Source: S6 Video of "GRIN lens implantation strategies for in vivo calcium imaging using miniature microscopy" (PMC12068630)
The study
The authors describe surgical procedures for implanting gradient-index (GRIN) relay lenses in the mouse brain, so that a head-mounted one-photon miniature microscope can record calcium activity in deep regions during free behaviour. They cover several brain regions, lens sizes and ways of preparing the tissue above the target.

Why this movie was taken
It is the example raw recording from vCA1, a subregion of the hippocampus, in a mouse operated on at six to eight weeks of age. The lens is 0.5 mm in diameter and 6.1 mm long; the microscope is a UCLA Miniscope V4. It is a single greyscale panel of raw fluorescence, before motion correction or cell extraction. Brightness comes from a genetically encoded calcium indicator (GCaMP type; the exact indicator and virus are not given in the main text) and rises with calcium; out-of-focus background is also collected. Frame rate, scale bar, treatment and the animal's behaviour during the clip are not stated.

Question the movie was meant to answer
What does raw calcium imaging of vCA1 look like through this lens, and can activity of individual cells be seen?

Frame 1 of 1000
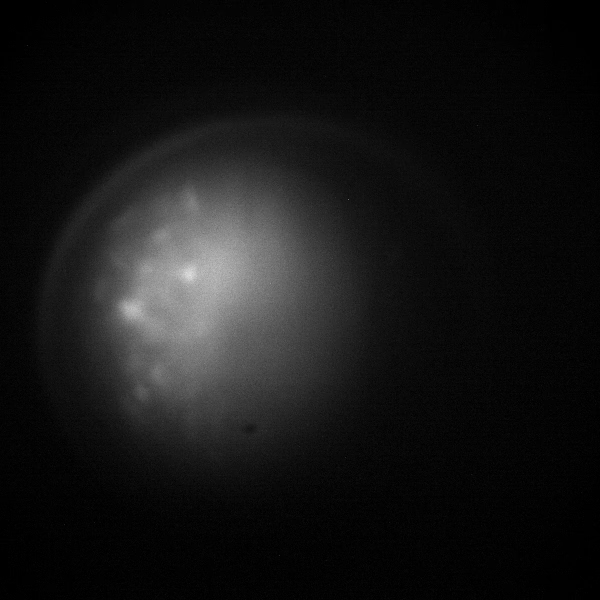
The neurons under this lens belong to ventral CA1, the hippocampal output region known from other work to project to amygdala, prefrontal cortex, accumbens and hypothalamus and to contribute to anxiety-related and social behaviour. Most of its neurons are excitatory pyramidal cells packed into a thin layer, with inhibitory interneurons controlling when they fire. During spikes, voltage-gated channels let calcium into the soma; GCaMP binds it and brightens, then dims over roughly a second as pumps and buffers clear the calcium, so the reporter is a slow, smoothed readout of spiking. The recording tests whether single cells can be followed this way in raw data.

At this moment two compact, probably somatic sources stand well above their surroundings, and several fainter ones lie around them in the same half of the lens field. The two bright cells may be in the middle of calcium transients, but strong expression or high resting calcium would look the same in one frame. The broad haze probably combines GCaMP in neuropil with cells above and below focus. Resolvable cells are nearly absent from the opposite half, which could reflect patchy expression, a cell layer tilted away from the focal plane, or uneven light collection.

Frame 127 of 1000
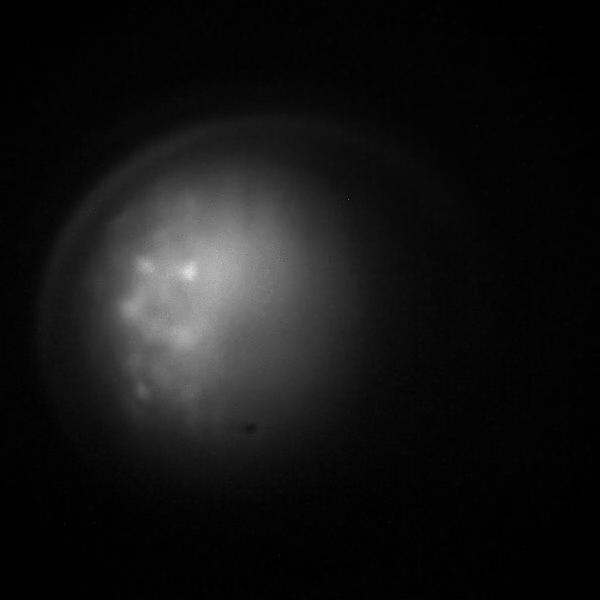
Individual vCA1 cells are now changing calcium independently, which makes some of their brightness activity rather than just expression level. One of the two cells bright at the start, the one nearer the lens edge, steadily loses about a third of its contrast, as expected if calcium is being cleared after an earlier burst. The other fades by about a quarter over the first three quarters of the interval, then recovers quickly and ends brighter than it began, so it probably fired again.

Meanwhile a broad source below this pair emerges, peaks at about the same three-quarter point and softens slightly; its blurred outline suggests a cell out of focus or several overlapping cells. From mid-interval a faint cell beside the recovering one climbs into a distinct spot, probably from continued spiking. Two faint sources, one beyond the pair and one lower down, fade quickly toward the haze. Small tissue movements could alter focus, but neighbours rising and falling at different times argue against movement or illumination as the whole explanation.

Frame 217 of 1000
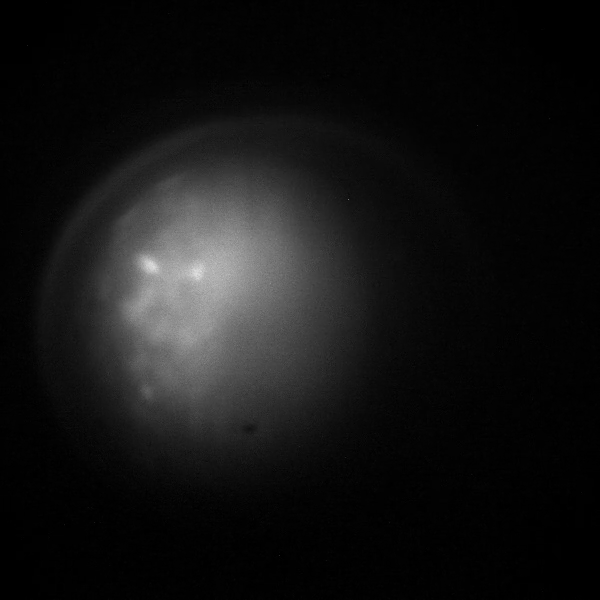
The balance of activity between the two brightest vCA1 cells reverses. The inner cell stays prominent through about the first half, then dims modestly as its calcium probably falls. Its neighbour toward the lens edge continues the climb it began earlier, nearly doubling its brightness above the haze in one steady ramp, overtakes the inner cell before mid-interval and levels off near the end. A single burst usually gives GCaMP a quick rise and slower decay, so this long ramp more likely reflects repeated spikes whose calcium adds up faster than it is cleared.

The broad source below them loses contrast gradually throughout, as expected if its activity has subsided. Closer to the lens edge, a compact bright source gives way to a fainter, elongated patch, perhaps overlapping cells or a process.

The cells shift back and forth together, so the tissue is moving under the lens, and brief dips in the ramp accompany some of these shifts. A tilt in focus could exaggerate these opposite changes, though uniform dimming could not produce them. One reversal does not show that either cell inhibits the other.

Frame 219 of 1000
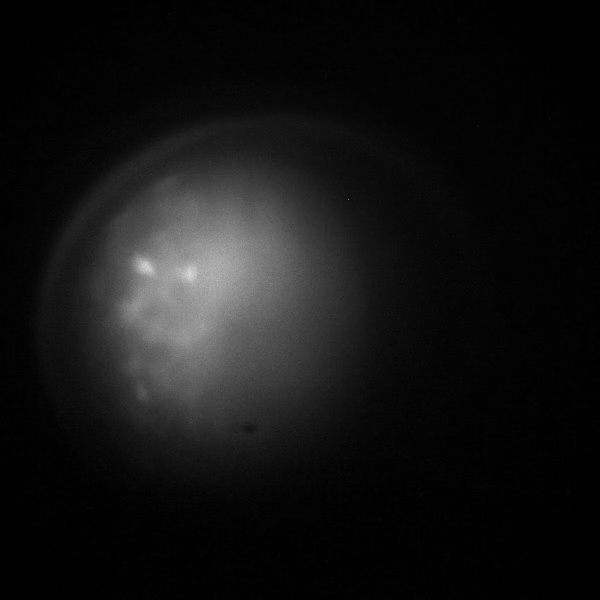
The vCA1 tissue slides beneath the lens, with no clear new burst of firing. Both bright neurons, the faint patch below the edge-side cell and the small source farther down all shift toward the near lens edge, while the lens rim stays fixed. The brain is therefore moving relative to the implant, rather than the microscope moving relative to the lens. A jump this fast is probably mechanical, as when the head accelerates or pulse and breathing press on soft tissue, but the mouse's behaviour is not shown.

The cell farther from the edge moves more, so the pair draws slightly closer together. This could mean that the tissue deforms, that the cells lie at different depths, or that the lens distorts its periphery. Both somata and the patch keep the same contrast, so their calcium probably remains elevated and this small slide does not noticeably defocus them.

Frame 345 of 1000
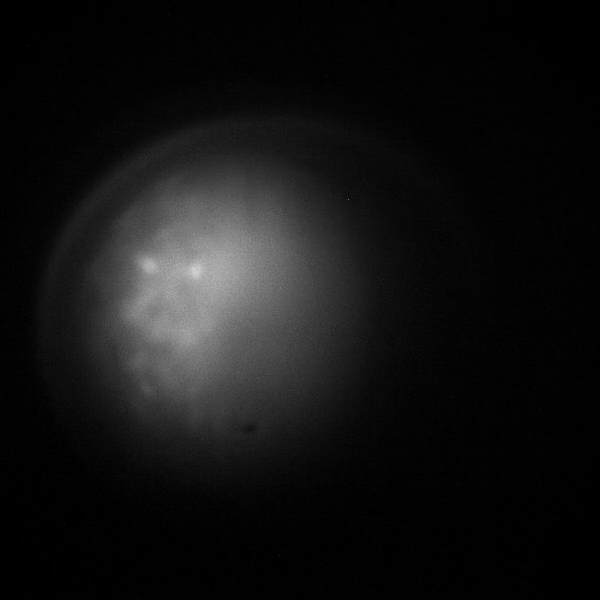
Activity falls in the vCA1 edge-side neuron while its inner partner and the broad source below them rise again. The edge-side cell declines steadily and has lost about a third of its height above the haze by the end, as expected if its repeated firing has slowed and calcium is being cleared. Its partner brightens as this decline begins, holds, then weakens over the second half, so it probably fired again. The gap between them narrows, but the edge-side cell still stands higher above its own surroundings; the inner cell can look brighter because it lies over stronger haze.

The broad source rises sharply about a third of the way through, while both neighbours are steady or falling, then fades more slowly. This quick rise and slow fall is the shape of a calcium transient, and its return in the same place suggests that the same cell or cluster was recruited again. The small source farther down fades.

The tissue also slides back from the lens edge, and the pair's spacing widens again, so the earlier displacement was largely elastic.

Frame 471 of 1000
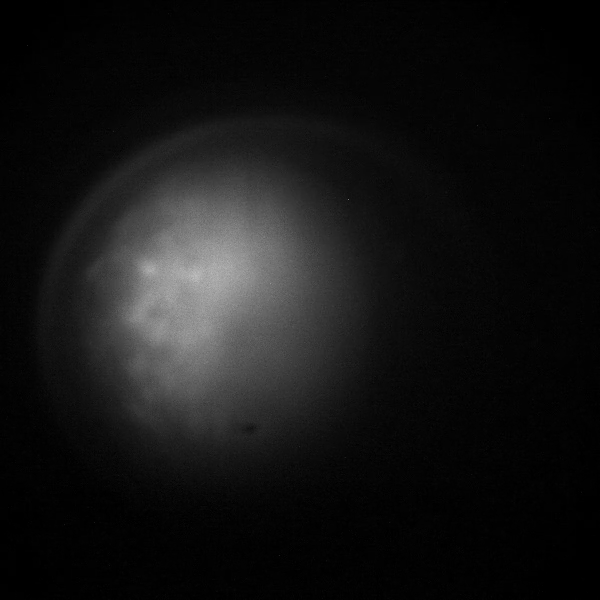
The vCA1 cell farther from the lens edge drops out of its long active state, while activity shifts to sources nearer the edge. It declines smoothly through the whole interval until it barely exceeds the surrounding haze. Such a slow, continuous fall probably means that firing tapers off and calcium clearance overtakes entry. This weakens my earlier idea of a high baseline: much of its brightness was probably activity. Its edge-side neighbour also dims, by about a quarter, and keeps its lead.

The small source farther down and the broad source both fade gradually toward the haze. Meanwhile the elongated patch near the edge brightens to a peak near the middle and then subsides. A faint slanted streak still closer to the rim follows, peaking about three quarters of the way through and then weakening. These successive rises and falls suggest separate calcium events. The streak could be a newly active process, or a soma stretched by the lens's peripheral distortion.

The tissue still shifts slightly, so focus may contribute, but sources rising and falling at different times argue against uniform defocus or bleaching.

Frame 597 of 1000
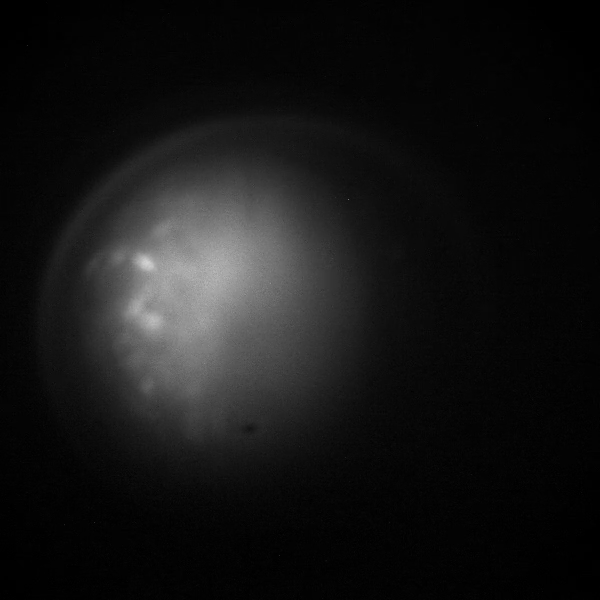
Several vCA1 sources toward the lens edge brighten in turn, while the cell farther in finishes fading into the haze by about the middle. A faint cell between the edge-side neuron and the rim rises first. A compact, soma-like cell beside the elongated patch follows more slowly, and then the small source farther down returns. The edge-side neuron first softens, then climbs steeply in the second half together with the patch, becoming the brightest source. It roughly doubles in height above the haze without becoming smaller, so renewed firing is likelier than refocusing.

The compact cell is a separate site from the broad source seen earlier: it lies well over a soma length nearer the lens edge, and the broad source itself keeps fading.

Shared input could recruit such a group, but the staggered starts fit cells joining one after another better than a single synchronous burst. A slow focus drift could contribute; apart from one brief edgeward jolt, however, the tissue's lateral position hardly changes. The inner cell's smooth decline at a steady position therefore favours calcium clearance.

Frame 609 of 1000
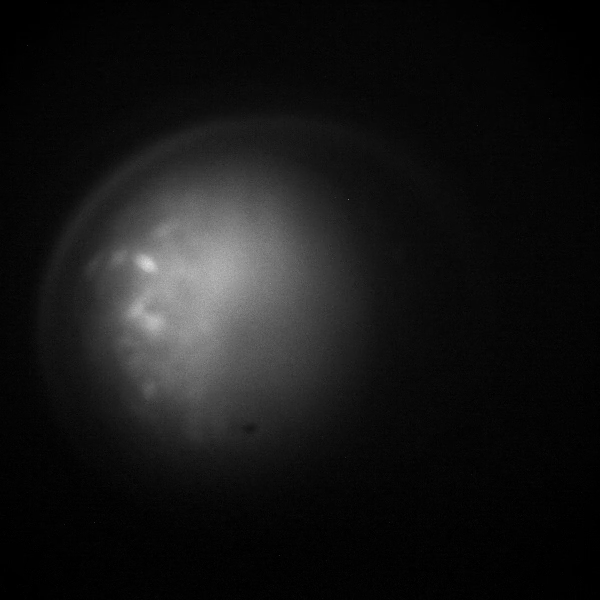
The group of vCA1 cells toward the lens edge stays active, with no clear new recruitment. The edge-side neuron remains the brightest source throughout, so its calcium stays high, probably because of continued spiking, slow clearance after the recent climb, or both. The compact cell below it, the elongated patch and the faint cell nearer the rim also hold their contrast, so none of the recently recruited group has visibly begun to decay. Over only about six new camera images, that steadiness agrees with slow calcium signals rather than single short events. The inner cell does not reappear, even as the tissue moves.

The tissue briefly shifts one way and then returns past its starting position. The small source farthest down is displaced more than the edge-side neuron, widening the gap between them. This again indicates uneven tissue deformation, different cell depths or lens distortion, so a single rigid shift would not fully align these cells.

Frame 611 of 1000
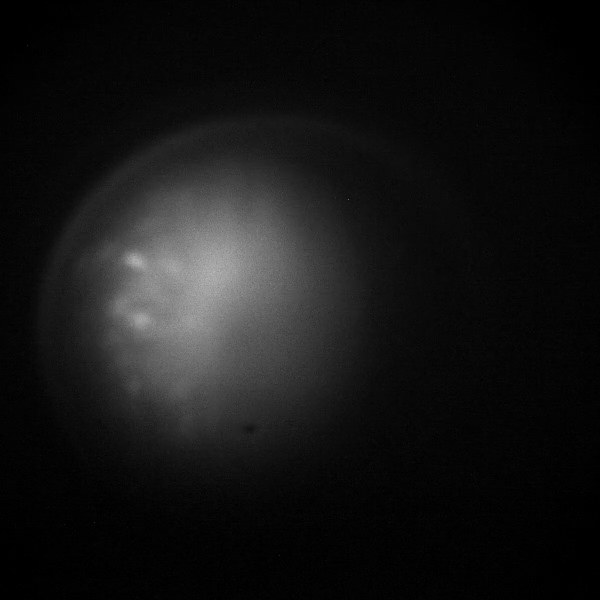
The vCA1 tissue lurches toward the near lens edge again, and this movement probably explains most of the change in brightness. The edge-side neuron, the compact cell below it and the small source farthest down all move together while the lens rim stays fixed; the elongated patch and the small source move somewhat farther, as in the earlier uneven shifts.

The edge-side neuron dims and softens, the faint sources between it and the rim nearly vanish, and the compact cell holds its contrast better. Only about one new camera image separates these frames, so simultaneous calcium clearance in several cells is less likely than a tilt in focus or poorer light collection at the lens periphery.

A faint spot also appears inward of the edge-side neuron, possibly the inner cell that had disappeared. Its return with the jolt would suggest that defocus had helped hide it, though a new calcium rise cannot be excluded.

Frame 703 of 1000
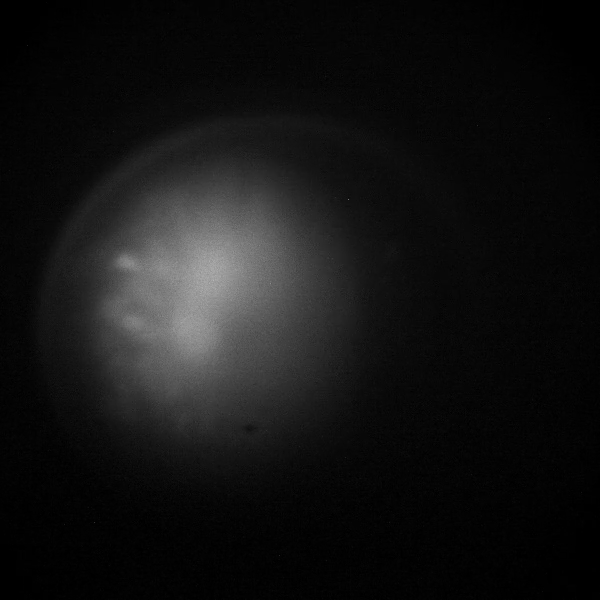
A different part of the vCA1 field becomes active while the compact cell below the edge-side neuron winds down. A broad, blurred source strengthens late, well inward of the compact cell, and is the clearest new signal by the end. Its size and soft border suggest one or more cells out of focus, or active neuropil, rather than a single soma in focus.

The tissue swings back from the lens edge, then repeatedly toward it and away. The edge-side neuron and elongated patch sharpen with each return and blur with each edgeward shift, so much of their flicker is probably focus. The compact cell behaves differently: it recovers little at the last return, when its neighbours sharpen, so its calcium has probably fallen. The inward source is already brightening at that return, which argues against focus alone.

The faint spot inward of the edge-side neuron shows again during another edgeward shift, supporting the idea that defocus helps hide it.

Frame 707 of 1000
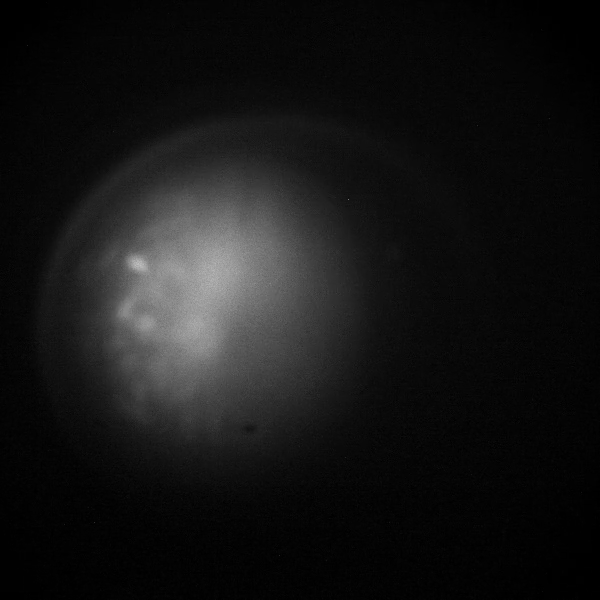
The vCA1 tissue springs back from the near lens edge, and the edge-side cells return to focus together. The edge-side neuron grows brighter and better defined in two steps, the elongated patch resolves into a slanted streak, and the compact cell beside it becomes rounder. These changes follow the slide within only about two new camera images, which points to refocusing and better light collection more than a joint burst of spikes, although some added firing in the edge-side neuron cannot be excluded.

The compact cell gains far less than its neighbours: it brightens only in step with the haze around it, so its contrast stays at the reduced level reached before the slide. That supports the earlier reading that its calcium had genuinely fallen.

The broad inward source shifts much less than these cells and keeps its contrast. Its persistence through the realignment supports a real calcium signal, and its smaller displacement fits a different depth, uneven tissue deformation or the lens's peripheral distortion.

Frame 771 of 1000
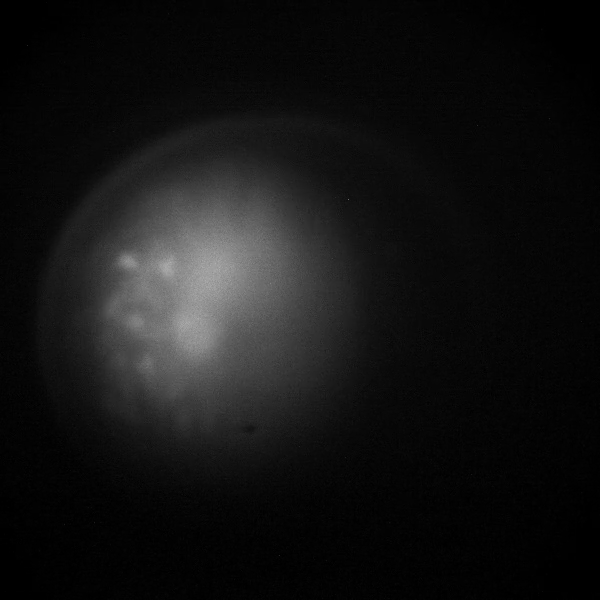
The inner vCA1 cell, hidden for much of the recent recording, becomes active again, just after a small source low in the cluster. That low source is not the one farthest down, which keeps fading; it lies somewhat farther inward, near a faint source that was visible at the start and had soon disappeared. It rises quickly early in the interval, and the inner cell follows by about the middle, sharpening into a soma-like spot that approaches the edge-side neuron in prominence. Focus still shapes what is seen: the inner cell is crispest when the tissue slides edgeward, just as the edge-side neuron blurs, as expected if they lie at different depths. Yet the inner cell remains visible when the tissue swings back inward, a position where it was nearly lost earlier, so new calcium entry from spiking probably contributes. It also moves farther than its neighbour with each slide, as the original inner cell did, supporting its identity.

The broad inward source becomes better defined to a peak near the middle, then softens but persists. The edge-side neuron's dimming mostly follows the movement and is weak evidence for reduced firing.

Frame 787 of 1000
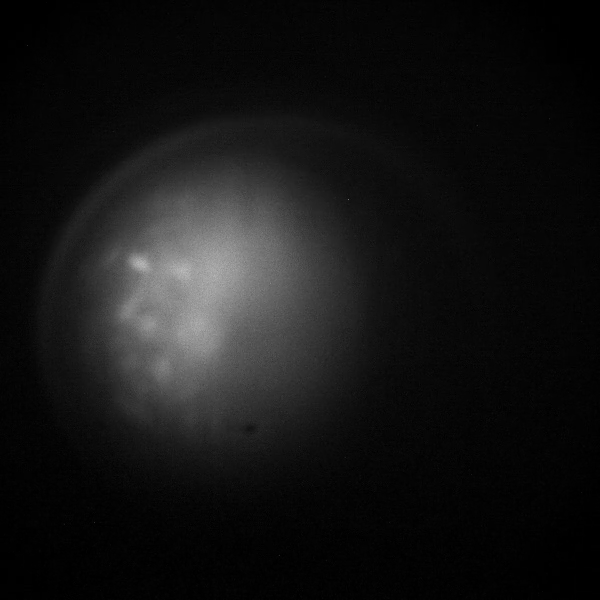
The vCA1 tissue rocks under the lens, and this motion largely decides which active cells look strongest. The edge-side neuron dims at each edgeward position and sharpens at each inward one, ending brightest after the last return. The inner cell does the opposite, becoming compact edgeward and spreading inward. Such repeatable, opposite switching points to different depths or a tilted cell layer, since independent spiking would not be expected to follow position so closely. It also strengthens the view that the edge-side neuron's recent dimming was mostly focus.

The inner cell still stays visible at the final inward position, so its calcium probably remains elevated. The slanted patch and a faint streak near the rim also resolve on the returns, with no clear sign of new firing.

The recently recruited low source travels most and the broad inward source least. The latter persists, slightly softer, consistent with sustained activity at another depth, though uneven tissue deformation or lens distortion could also explain the difference in travel.

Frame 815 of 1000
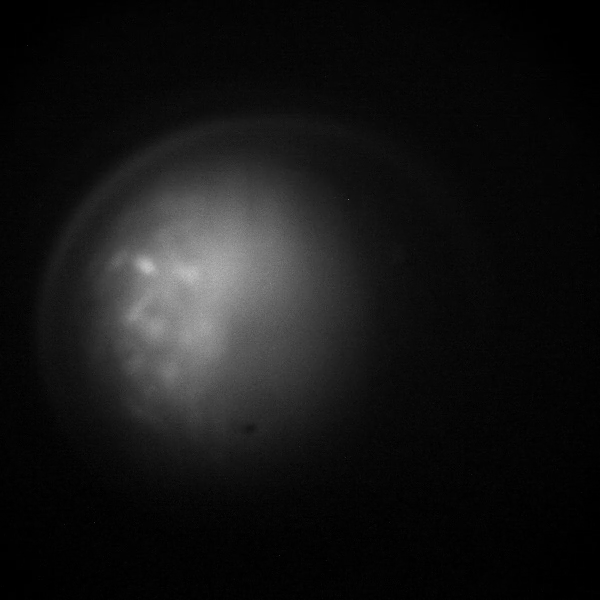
The vCA1 cells toward the lens edge stay active, while the broad inward source keeps winding down. That source softens through the interval while barely changing place apart from the shared rocking. It fades even between moments when the tissue lies at nearly the same position, as expected if firing has slowed and calcium is being cleared. The tissue also drifts inward, however, and this source is consistently softer at inward positions, so defocus accounts for part of the loss, especially late.

The edge-side neuron remains brightest throughout, so its calcium probably stays high. As the tissue drifts inward, the slanted patch narrows into a clearer streak and the one near the rim resolves better, while the compact cell and the recently recruited low source blur. The inner cell tightens during brief edgeward dips, then spreads again, repeating its earlier dependence on position. Its continued visibility farther inward supports sustained calcium elevation, with no clear new burst in either of the two brightest cells.

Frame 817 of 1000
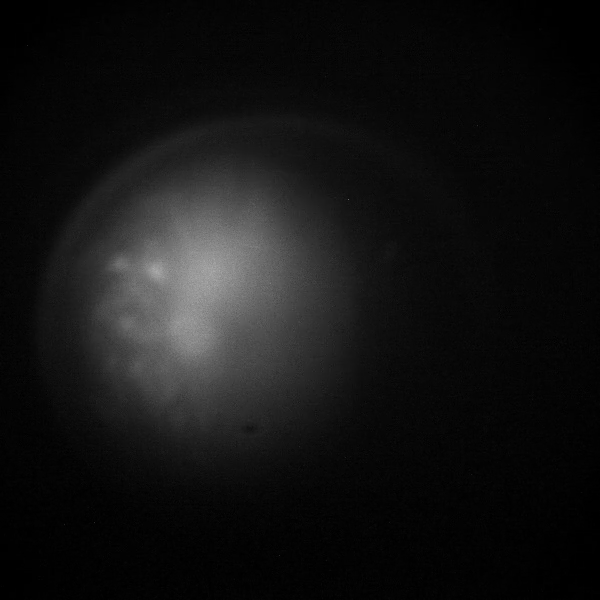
The vCA1 tissue lurches toward the near lens edge in about one new camera image, by roughly one and a half soma lengths, and the two brightest cells swap prominence without needing any new firing. The edge-side neuron dims and blurs as it nears the rim, while the inner cell tightens into a compact soma and now lies close to where its neighbour was. The inner cell again moves farther and the pair draws closer together. The compact cell and the low source make a similar jump, which supports these identities and argues against the edge-side neuron simply having moved inward. The slanted patch is lost in the haze, probably through defocus or poorer light collection near the rim.

The broad inward source moves much less and becomes better defined, so refocusing explains part of its latest softening. It regains only a small share of the contrast lost since its peak, however, so most of its earlier decline still fits calcium clearance.

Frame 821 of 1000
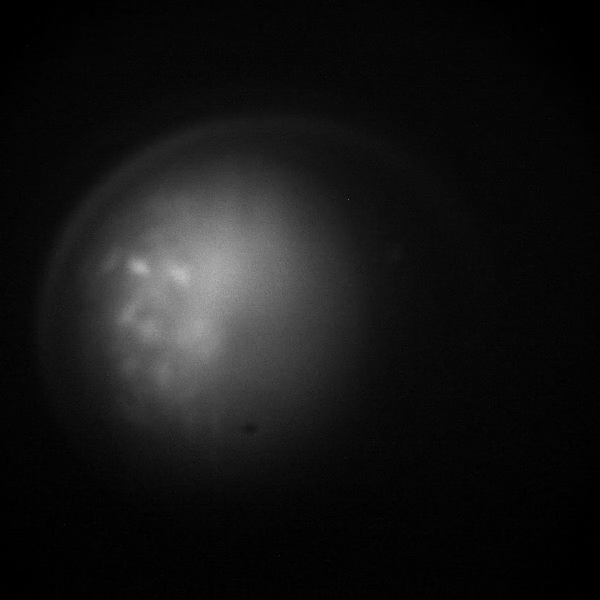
The vCA1 tissue recoils inward from the lens edge, and the edge-side neuron regains its lead within about two new camera images. It brightens and sharpens in two steps as it moves away from the rim. The slanted patch and the streak near the rim also resolve again, so refocusing or better light collection explains the recovery more simply than a joint burst of spikes.

The inner cell spreads into a slightly elongated shape and again moves a little farther, reopening the gap between the pair. It remains almost as prominent as its neighbour, so its calcium is probably still elevated. The low source nearly vanishes partway through and then returns, too briefly to suggest calcium clearance and renewed firing; motion blur or a passing focus change is likelier.

The broad inward source moves least and softens only slightly. It shows no clear change in activity across this brief recoil, too short to say anything about its slower decline.

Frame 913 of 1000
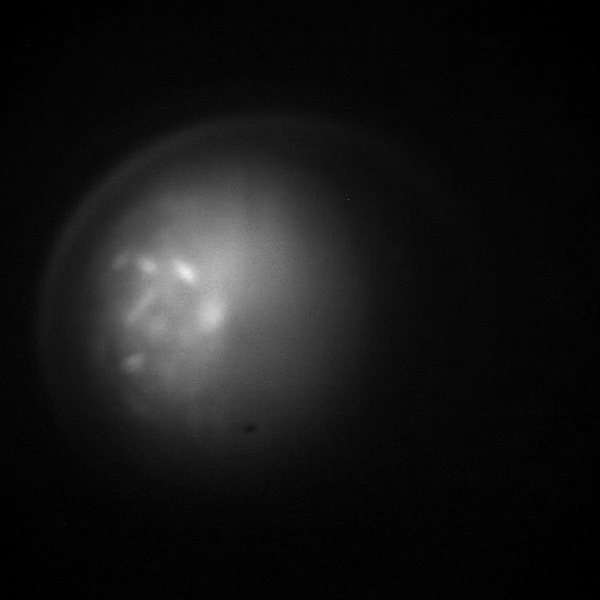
The lead in vCA1 passes to the inner site as several neurons separately raise their calcium. The inner signal climbs from early in the interval, probably through repeated firing, overtakes the edge-side neuron around mid-interval and ends higher above the haze than at any earlier time. As it grows it narrows into a tilted oval, centred about a quarter of a soma length nearer the edge-side neuron than the inner cell lay earlier at the same tissue position. It could therefore be an overlapping neighbour, or the same cell seen at a different depth.

A compact signal grows at the inward margin of the broad source, peaks late and softens slightly by the end. It is displaced from the broad source's earlier centre by more than the tissue moved, so another cell in the same cluster may have been recruited. A small source lower down, toward the lens edge, strengthens gradually to the end, and the faint cell near the rim peaks before mid-interval.

The edge-side neuron dims steadily, as expected if calcium clearance exceeds entry. Late on, the tissue slips briefly back to nearly its starting position, yet the growing sources are far brighter there than at first. Lateral position alone therefore cannot explain the change, though a slow axial focus drift remains possible.

